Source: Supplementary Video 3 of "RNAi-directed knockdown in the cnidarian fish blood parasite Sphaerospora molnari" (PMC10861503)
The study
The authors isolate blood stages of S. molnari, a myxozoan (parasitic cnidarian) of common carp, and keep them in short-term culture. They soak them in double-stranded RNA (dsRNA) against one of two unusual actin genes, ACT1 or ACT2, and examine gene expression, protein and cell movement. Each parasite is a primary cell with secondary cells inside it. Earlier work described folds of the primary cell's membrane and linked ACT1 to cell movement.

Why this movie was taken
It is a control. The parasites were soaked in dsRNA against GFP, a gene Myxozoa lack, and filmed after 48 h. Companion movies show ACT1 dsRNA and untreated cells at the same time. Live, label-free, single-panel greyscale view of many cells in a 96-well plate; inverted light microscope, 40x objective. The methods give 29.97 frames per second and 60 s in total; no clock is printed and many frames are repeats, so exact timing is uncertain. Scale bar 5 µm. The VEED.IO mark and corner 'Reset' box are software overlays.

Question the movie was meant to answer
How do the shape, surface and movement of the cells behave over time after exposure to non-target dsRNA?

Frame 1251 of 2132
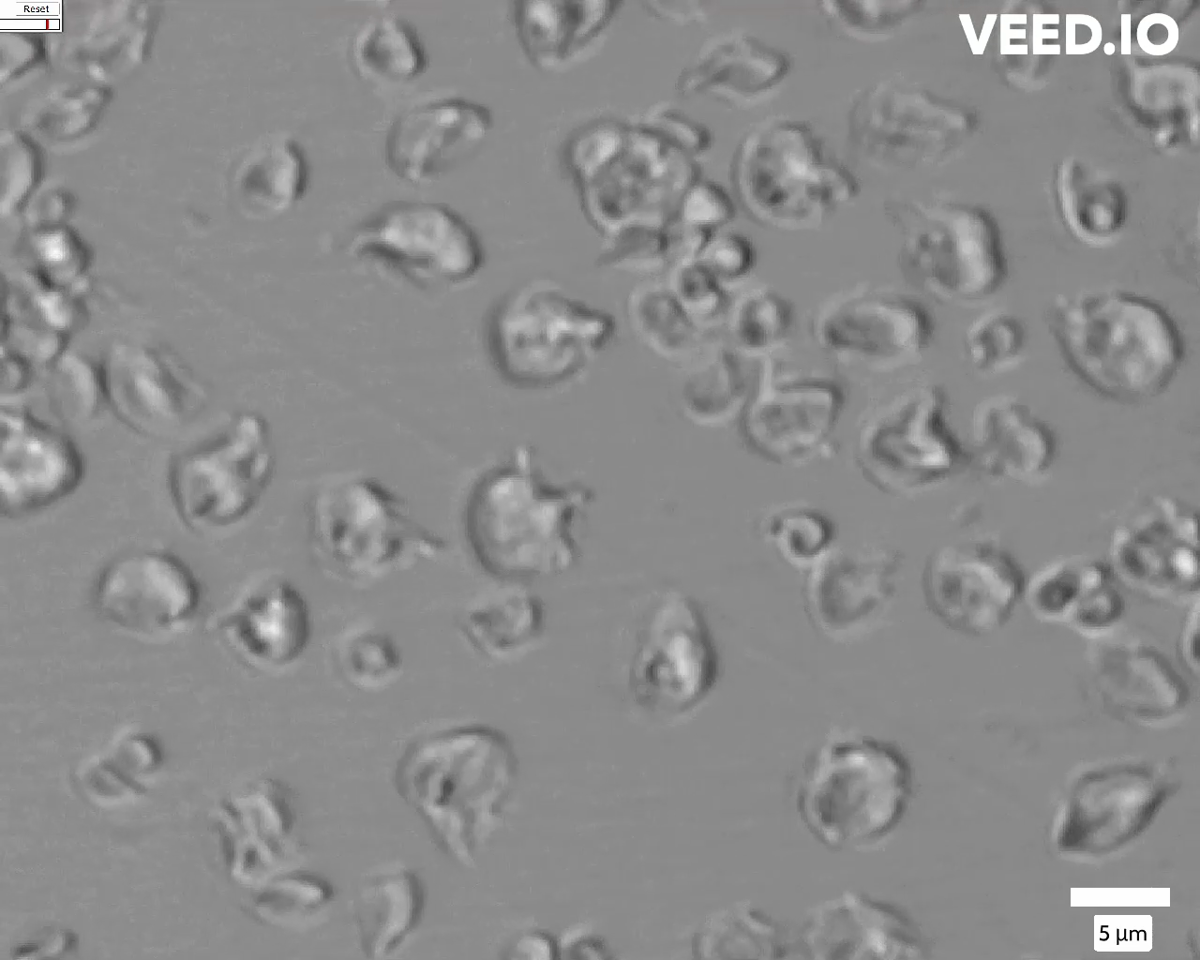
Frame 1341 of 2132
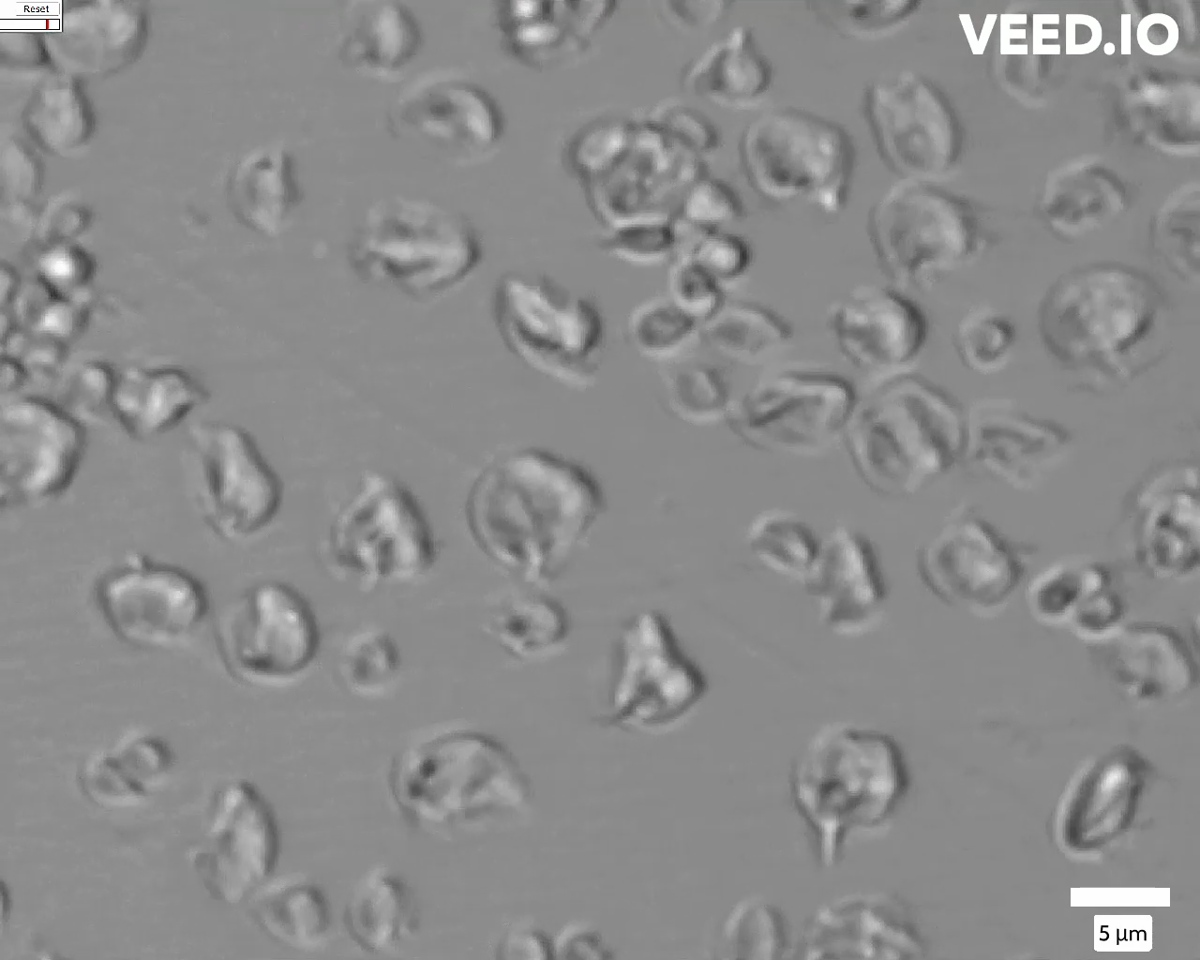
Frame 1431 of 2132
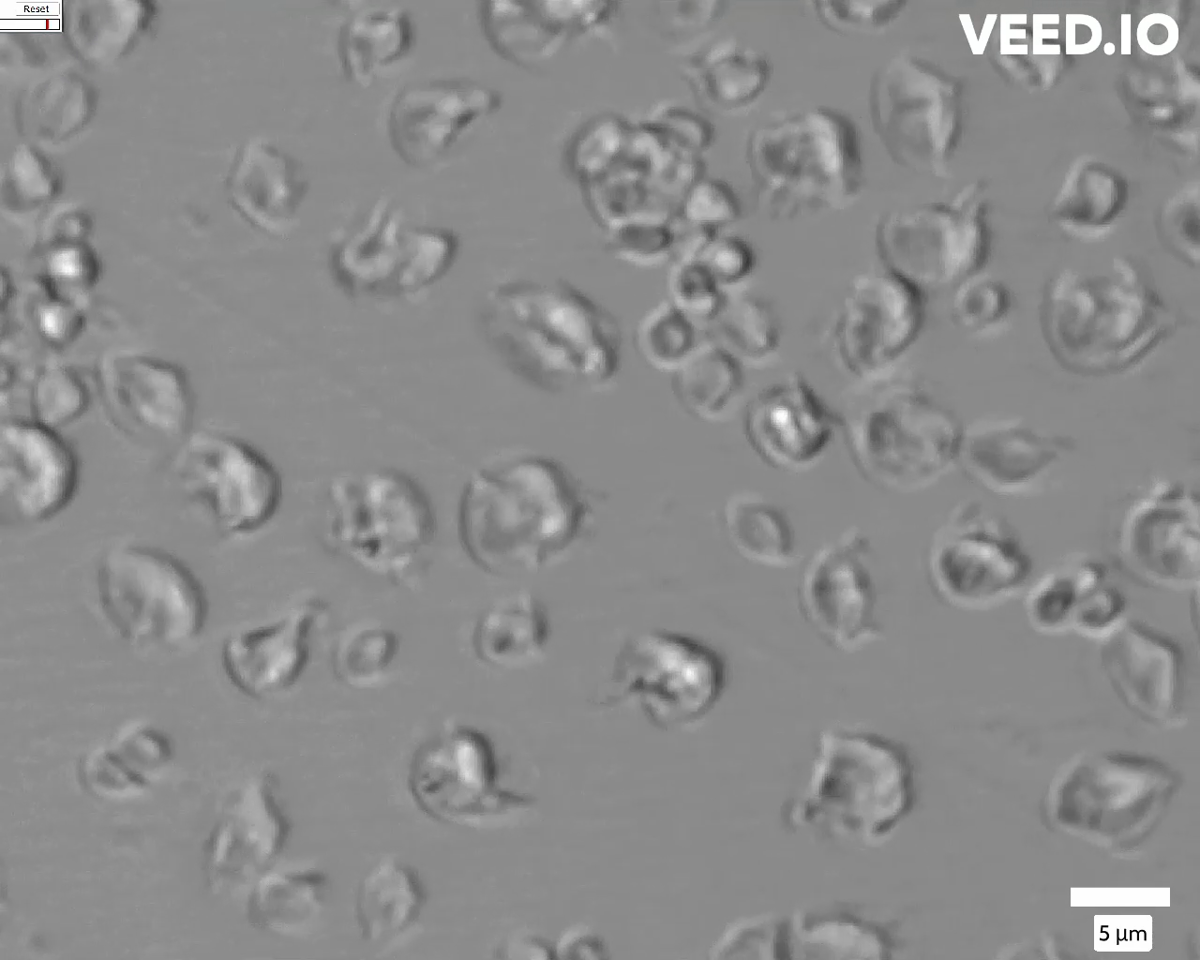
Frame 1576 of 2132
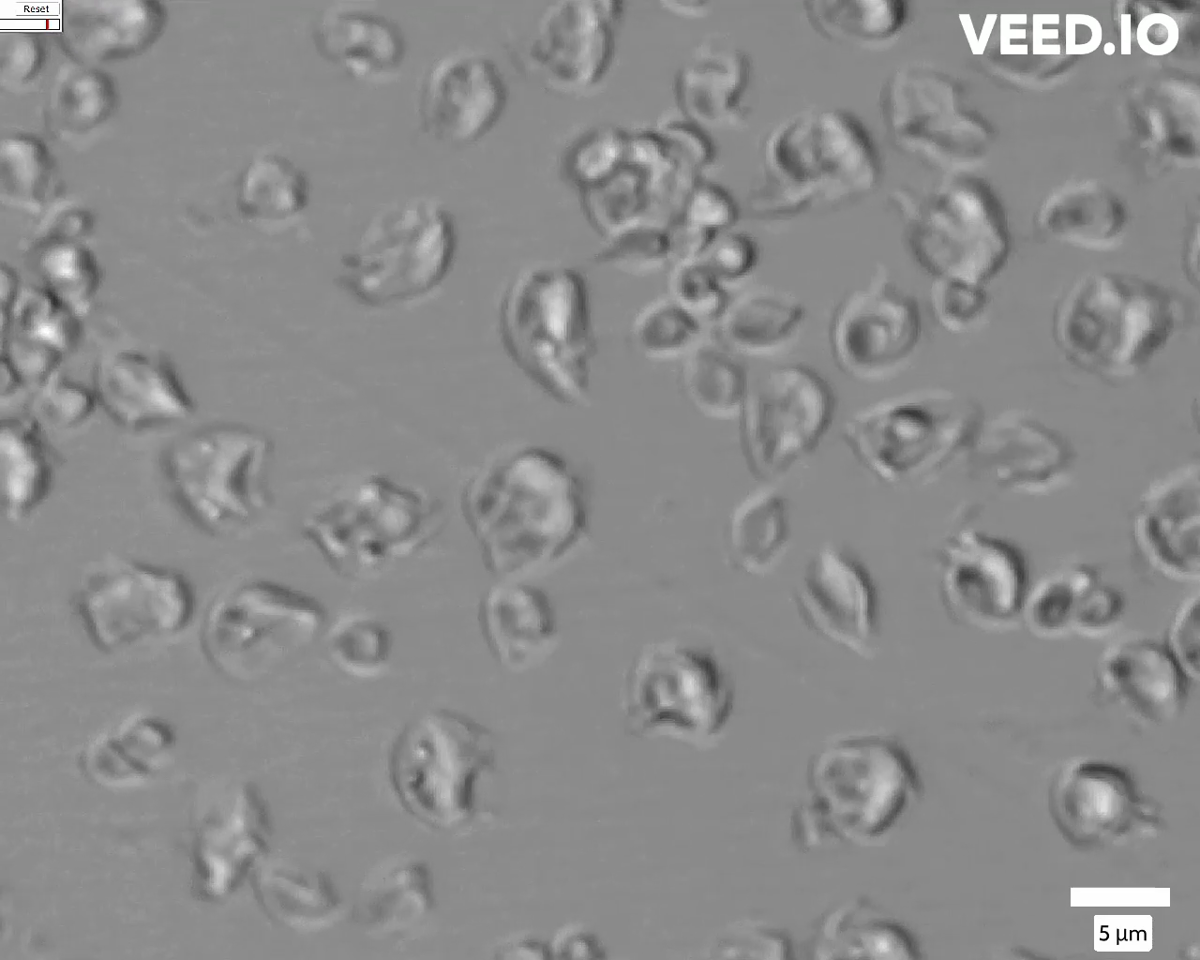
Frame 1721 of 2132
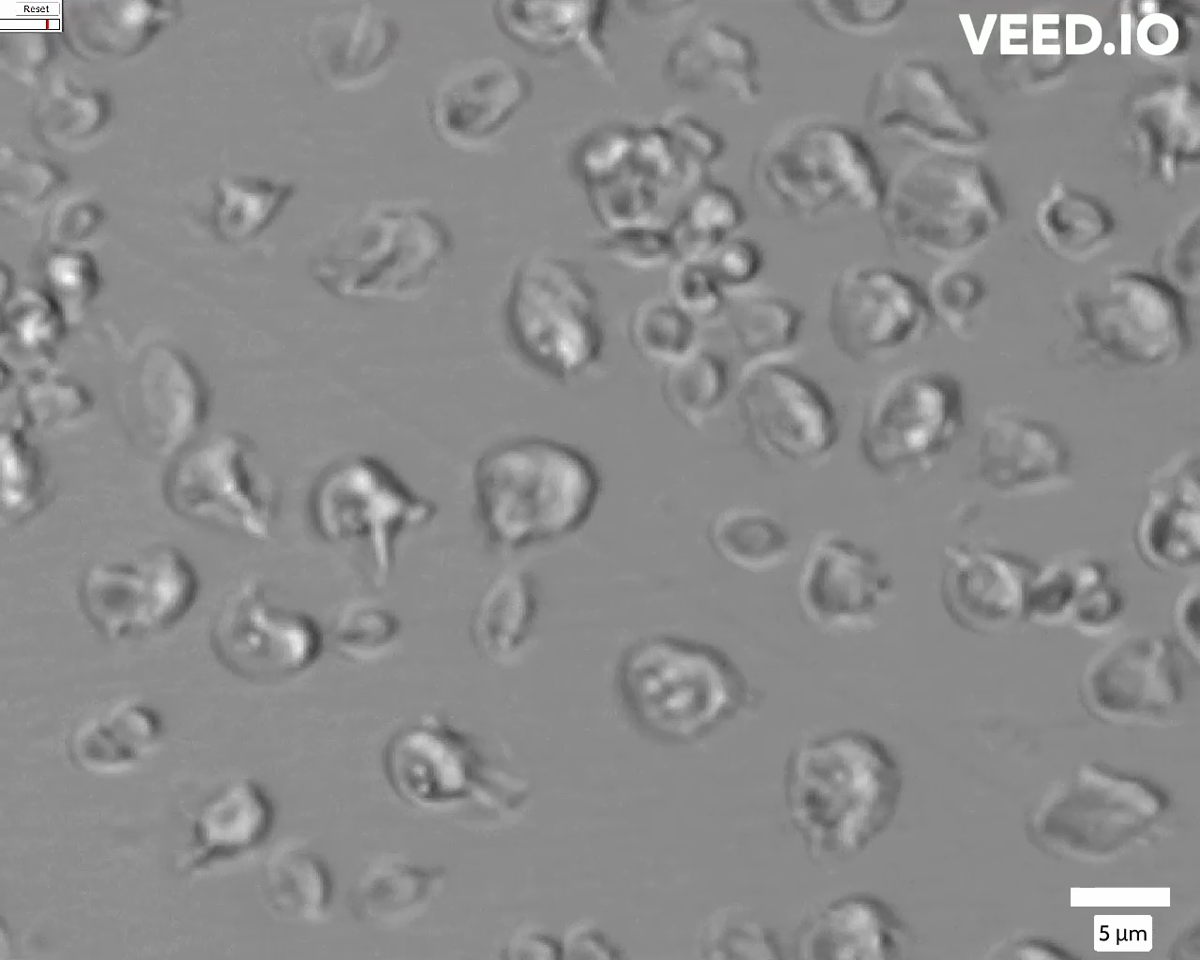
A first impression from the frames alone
Parasites collapse into dense refractile bodies and reopen within about a second. The frames show pale, broad cells becoming small, bright, dense bodies and then broad sheets again, while neighbours stay spread. The notes time individual transitions at about half a second at the nominal rate. A shared osmotic change would affect neighbours alike, so the cause probably acts within each cell. The inference is a contractile cortex that gathers stored membrane folds and then releases them. This would add a whole-cell contraction to the known fold cycle. The alternative is a flat cell tipping edge-on, which would also look narrow and bright.

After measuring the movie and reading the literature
Tumbling parasites look small and bright at times
Two cells of this fish blood parasite switch between a pale, broad look and a smaller, brighter, rounder look, one of them within about half a second, and their outlines fit a thick, folded cell turning in place, although a mild rounding-up of the cell cannot be ruled out.

Blood stages of S. molnari tumble on the spot by raising and taking back folds of the primary cell's membrane. The first reader saw two cells turn from pale sheets into dense bright bodies and back, and proposed a whole-cell contraction.

The tests that would settle this, imaging in depth and inhibitors, cannot be run here, and comparison with the ACT1 knockdown gave no usable tracks. Cause and mechanism remain untested.

What is seen: both flagged cells do change. The crowded cell goes from broad to round and bright in about half a second at the nominal rate, and back. The cell above the scale bar stays round for over four seconds, then shows a narrow bright bar and a pale leaf. In its clear frames area falls 8%, width does not change and contrast rises 28%. The movie is continuous and the field nearly still.

What the outlines allow: a convex body that only turns cannot show a length below its greatest width. With percentiles, 16 of 17 isolated tracks, including 9 of 9 large cells, obeyed this. Shrinking real images by a quarter broke the rule in 7 of 7 tracks, so strong, even contraction is disfavoured in such cells. Area swings of the large cells match a thick turning body and not a thin sheet.

What counts against this reading: with single extreme frames, only 8 of 17 tracks obey the rule (3 of 9 large). The ratios exceed those of simulated rigid bodies, probably because folds lengthen outlines, so the test leans against contraction. Partial rounding at constant volume would escape it. One of three untreated tracks broke the rule, unchecked. The crowded cell is ambiguous: its compact length exceeds the width in its two separable broad frames, but not in merged ones. Roundness does not decide, because an elongated cell seen end-on is round.

The source labels this movie normal membrane fold induced tumbling and reports rotation with folds; none of its four main figures plots live shape. The 2016 paper, PMC5159882, already describes tumbling, an extremely plastic cell, folds retracting in 0.5-1 s, and expansions and contractions of the outer membrane that inhibitors disrupt.

The best reading, at about 70%, is known tumbling and folding seen from changing angles. A mild whole-cell rounding remains possible at about 15%. What is left as new is a set of outline numbers, so interest is low.

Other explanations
(1) Whole-cell contraction or rounding (about 15% as main cause). For: round compact stage in the crowded cell; small area goes with high contrast in 15 of 17 tracks, which turning also predicts; actin and myosin inhibitors disrupt movement in the 2016 study. Against: bar cell width unchanged, area -8%; strong isotropic shrinkage would have been detected in 7 of 7 tested tracks. Mild constant-volume rounding is not excluded.
(2) Folding or rolling of the cell as main cause (about 13%). For: bars, folds and protrusions are seen in both cells. Against: nothing measured separates it from tilt.
(3) Local focus change, osmotic change, or video artefact (about 2% together). Against: internal structure reorganises, neighbours do not change together, no splice.
Roundness does not decide: an elongated body seen end-on is also round, and in the 17 tracks the smallest outlines were rounder than the cell's mean in 4, longer in 6 and equal in 7.

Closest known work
PMC5159882 (passages opened): the same stage tumbles by folds that emerge and retract within 0.5-1 s; the primary cell is extremely plastic, with the membrane shifting as a whole; motility is made up of simultaneous expansions and contractions of the outer membrane; cytochalasin D and BDM disrupt it. Same: time scale, tumbling, plasticity, membrane contraction. Left as new: only outline and contrast numbers for single cells; no discrete whole-cell cycle is shown there or here. PMC10861503 (source, opened): same behaviour after knockdown. PMC8833907 and PMC6501462 were search hits, not opened.

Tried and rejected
Simple splitting merged the crowded cell with neighbours; the seeded version is cleaner but many broad frames still merge. First population run gave no output. ACT1 knockdown gave no usable tracks. Untreated 48 h gave ratios 0.85, 0.99 and 1.09: the 0.85 track goes against my reading, but its segmentation was not checked and its area swings are the largest, so it is unresolved. The 17 tracks include small cells and a near-static cluster, hence the separate count for 9 large tracks. Two arguments were dropped: bar-cell outline after 1681 (scale bar in the mask in most frames) and roundness of the smallest outlines (simulated turning and rounding differ too little).

